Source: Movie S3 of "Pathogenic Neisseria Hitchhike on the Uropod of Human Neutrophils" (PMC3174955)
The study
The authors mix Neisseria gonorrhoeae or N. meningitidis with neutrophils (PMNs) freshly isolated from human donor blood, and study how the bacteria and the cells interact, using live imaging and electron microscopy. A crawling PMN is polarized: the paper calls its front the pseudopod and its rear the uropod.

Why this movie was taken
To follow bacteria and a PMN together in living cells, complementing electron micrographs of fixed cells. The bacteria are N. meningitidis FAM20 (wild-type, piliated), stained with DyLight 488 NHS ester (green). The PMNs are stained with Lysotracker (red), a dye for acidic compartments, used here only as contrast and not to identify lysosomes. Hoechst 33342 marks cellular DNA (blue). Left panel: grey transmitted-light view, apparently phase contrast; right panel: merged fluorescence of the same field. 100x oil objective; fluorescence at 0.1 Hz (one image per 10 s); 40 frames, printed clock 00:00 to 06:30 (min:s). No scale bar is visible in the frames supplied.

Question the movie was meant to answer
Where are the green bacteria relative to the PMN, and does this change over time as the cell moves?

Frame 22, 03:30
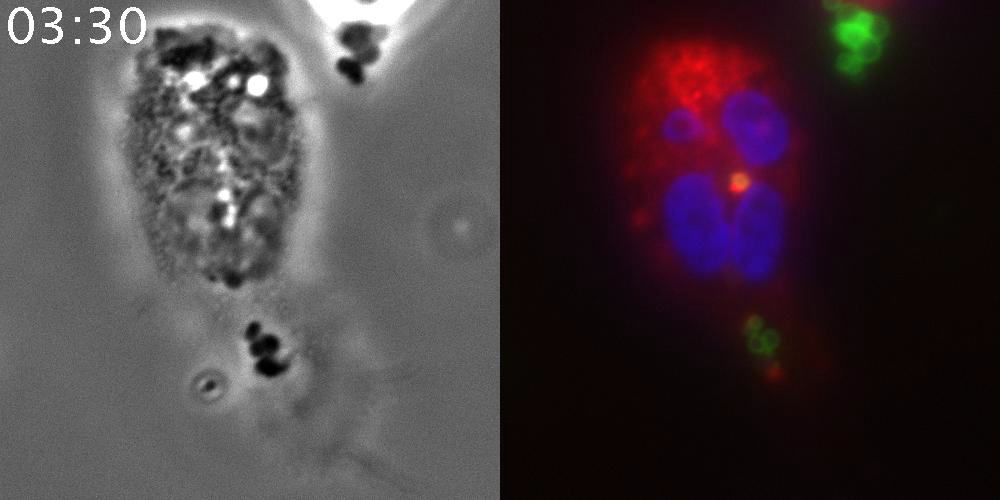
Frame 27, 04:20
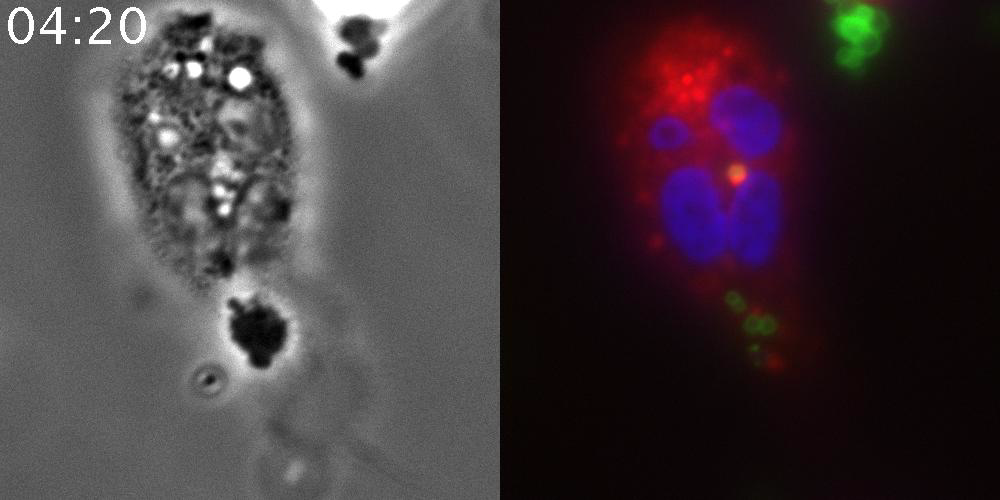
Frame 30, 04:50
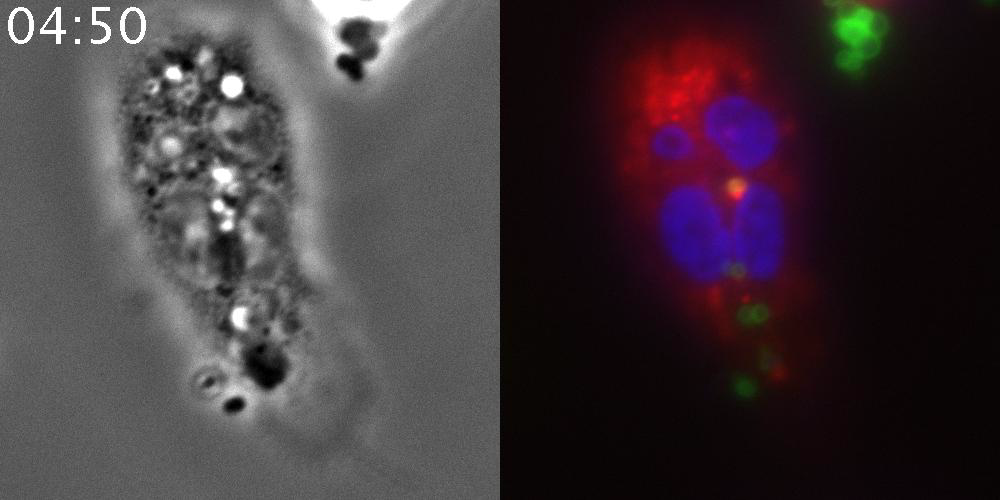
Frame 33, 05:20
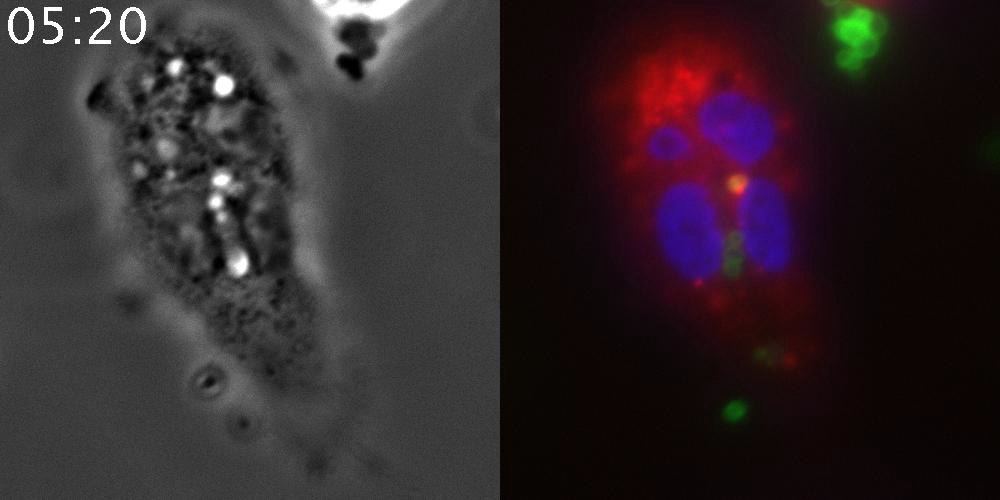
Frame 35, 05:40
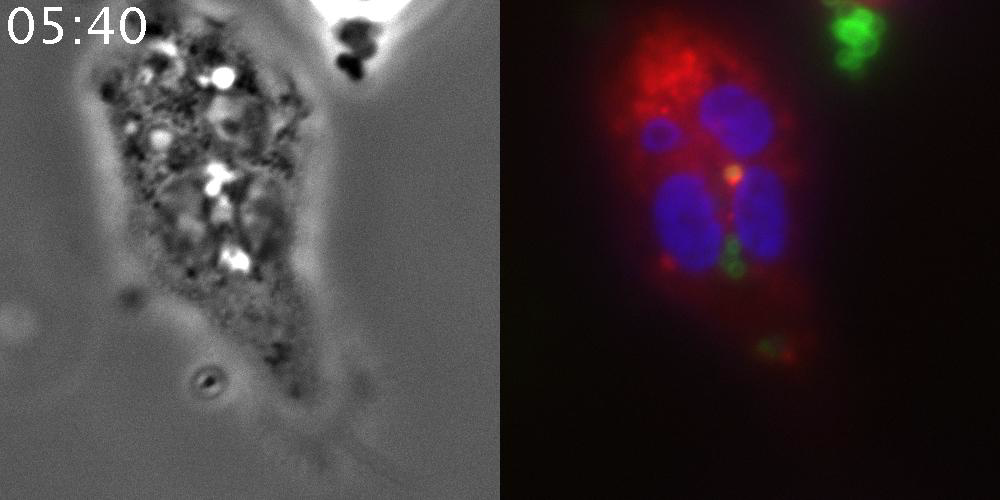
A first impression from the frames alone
Possible live uptake at the uropod: a phase-dense mass closes over the bacteria, then a phase-bright body moves inward with one pair. Seen: at 04:00 the rear diplococci are sharp, separate dark bodies on a thin tail. By 04:20 a haloed, knobbly phase-dense mass covers them, while DyLight still shows only a few cocci. By 04:40 the mass breaks up. From 04:50 a phase-bright round body coincides with a DyLight pair and travels with it to the rear lobes by 05:20. Known: actin-rich cups and ruffles look phase-dense, and fluid-filled vacuoles look phase-bright. Inference: the mass may be a ruffling or macropinocytic cup formed by the uropod, and the bright body a spacious phagosome. The notes read the mass mainly as heaped, contracted uropod, but this order of events suits engulfment at the rear of a crawling cell, where uptake is not usually expected. Widefield images cannot exclude bacteria lying above or below the cell.

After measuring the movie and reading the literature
Neutrophil's rear mounds over bacteria, then draws some in
In the one cell filmed, a thick dark mound rises over bacteria stuck to the tail of a crawling neutrophil and two of the three bacterial pairs then move up to the nucleus, one with a bright spot beside it; this fits the uptake at the rear that the paper already reports, but does not prove that the bacteria are inside.

A crawling neutrophil normally eats with its front. In this movie a few meningococci sit on its thin tail, and the question is whether the tail takes them in. Everything below rests on one cell.

What decides between inside and outside was not imaged: there is no outside-only stain, z-stack, actin reporter or fluid dye.

The sequence is real. At 04:00 the bacteria are separate dark bodies. From 04:10 dark material builds around the upper pair; by 04:20-04:30 a haloed, knobbly mass covers them, its dark area growing from 889 to 2272 px. It breaks up as granular cytoplasm fills the tail. A bright body appears beside the main pair at 04:40 and goes with it. The pair moves from 72-79 px behind the rear edge of the nucleus to within 4 px by 05:20-05:30, and stays within 12 px. Two of three pairs make this journey; the third stays in the tail.

The cell had covered these bacteria once before, at 01:10-01:40; they went out of focus, then reappeared on the tail. So one of two coverings led to inward movement. The second time they stayed resolved, though somewhat softer. From 04:30 the main bacteria form a hole in the red haze in 12 of 13 frames, against 0 of 17 earlier frames. I infer that they displace cytoplasm, by enclosure or in a deep groove. But the leading pair shows no hole in any of 7 frames before it merges with the main one, and one of three floating bacteria gives a false one. I give enclosure 0.6 for the main pair and 0.45 for both.

The mechanism is untested. Dark ruffle-like patches preceded the first re-expansion too, without uptake, so the mass may be heaped uropod about to re-spread. The bright body is about one coccus wide, later takes the bacteria's outline, and resembles bright bodies already in the cell. "Spacious" is not supported.

The paper already makes the main claim: bacteria were taken up by the uropod, citing this movie, with a late frame of this cell as Fig 7C. Its electron micrograph shows a close-fitting compartment there. What I did not find in the passages read is the mass, the failed first covering and the bright body. The five other movies could not test these, and searches found no other live example.

So the observation stands, uptake of one pair is likely but already reported, and the cup-and-vacuole mechanism remains a suggestion.

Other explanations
1. The mass is thick, heaped uropod that rounds up and re-spreads, and any uptake is a by-product; about 0.5 for the mass itself and compatible with uptake. For: dark ruffle-like patches also appear in the tail at f8-9 before the first re-expansion, which ended without uptake; halo of 205-218 fits a tall object; it breaks up as granules flow in. Against: growth begins around the upper pair at f26. An actin-rich ruffle cannot be told from this.

2. Bacteria lie on top of, under or in a groove of the cell and are carried forward; about 0.35 for the main pair, about 0.5 for the leading pair. For: no red hole at the leading pair (0 of 7); the paper shows surface-bound bacteria moving on neutrophils. Against: red hole at the main pair in 12 of 13 frames, DyLight still resolved, and the bacteria stay by the nucleus.

3. The bright body is the bacteria themselves with altered phase contrast in thick cytoplasm, or an unrelated vacuole; about 0.5. For: it later takes the outline of the cocci; other bright bodies already exist between the lobes. Against: at f29-31 it is a separate body one coccus to the side, and the leading pair is not bright at f29-32. The phase-fluorescence lag could produce that offset.

4. Decoding, drift or bleaching artefact; below 0.03.

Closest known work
PMC3174955 (source, opened) is the nearest: same movie, same uptake at the uropod. Left as new: only the order of events in this one cell (mass, bright body beside one pair, one failed covering before, one pair left behind).
PMC9630475 (opened, passages): H. pylori-infected neutrophils have F-actin and spikes at the uropod and a retraction defect; same place, not uptake.
PMC13406137 (opened, passages): macropinocytosis with dorsal ruffles and cup-like structures in primary human neutrophils after PMA; same proposed process, no bacteria or uropod in the passages read.
PMC10952784 (opened, passages): review; phagosomes move toward the cell centre after sealing, matching the inward move; the passages returned do not mention uropod entry.
PMC12647851, PMC6753371, PMC8355319 (not opened, search results only): meningococcal pili tubulate host membrane; gangliosides at meningococcal invasion sites; macropinosomes from colliding ruffles.
Nine searches gave no other paper on live bacterial uptake at a neutrophil uropod.

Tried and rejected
Drift from the fixed debris ring: the match scored 0.59-0.85 and jumped up to 30 px while the ring looks still, so the bacterial colony was used. Fine phase-green registration gave unstable offsets (two of seven frames outliers), so distances under about 8 px are not interpreted. Red content of the mass did not separate a ruffle from heaped uropod: rear masses 45-48 against 41 around them, front masses 24-78 against 23-80. Acidification was looked for as red gain at the moved bacteria after f32 and not found. The red hole as evidence for every moved pair: rejected, the leading pair has none (0 of 7). A random-position null for the hole had too few placements in many frames.

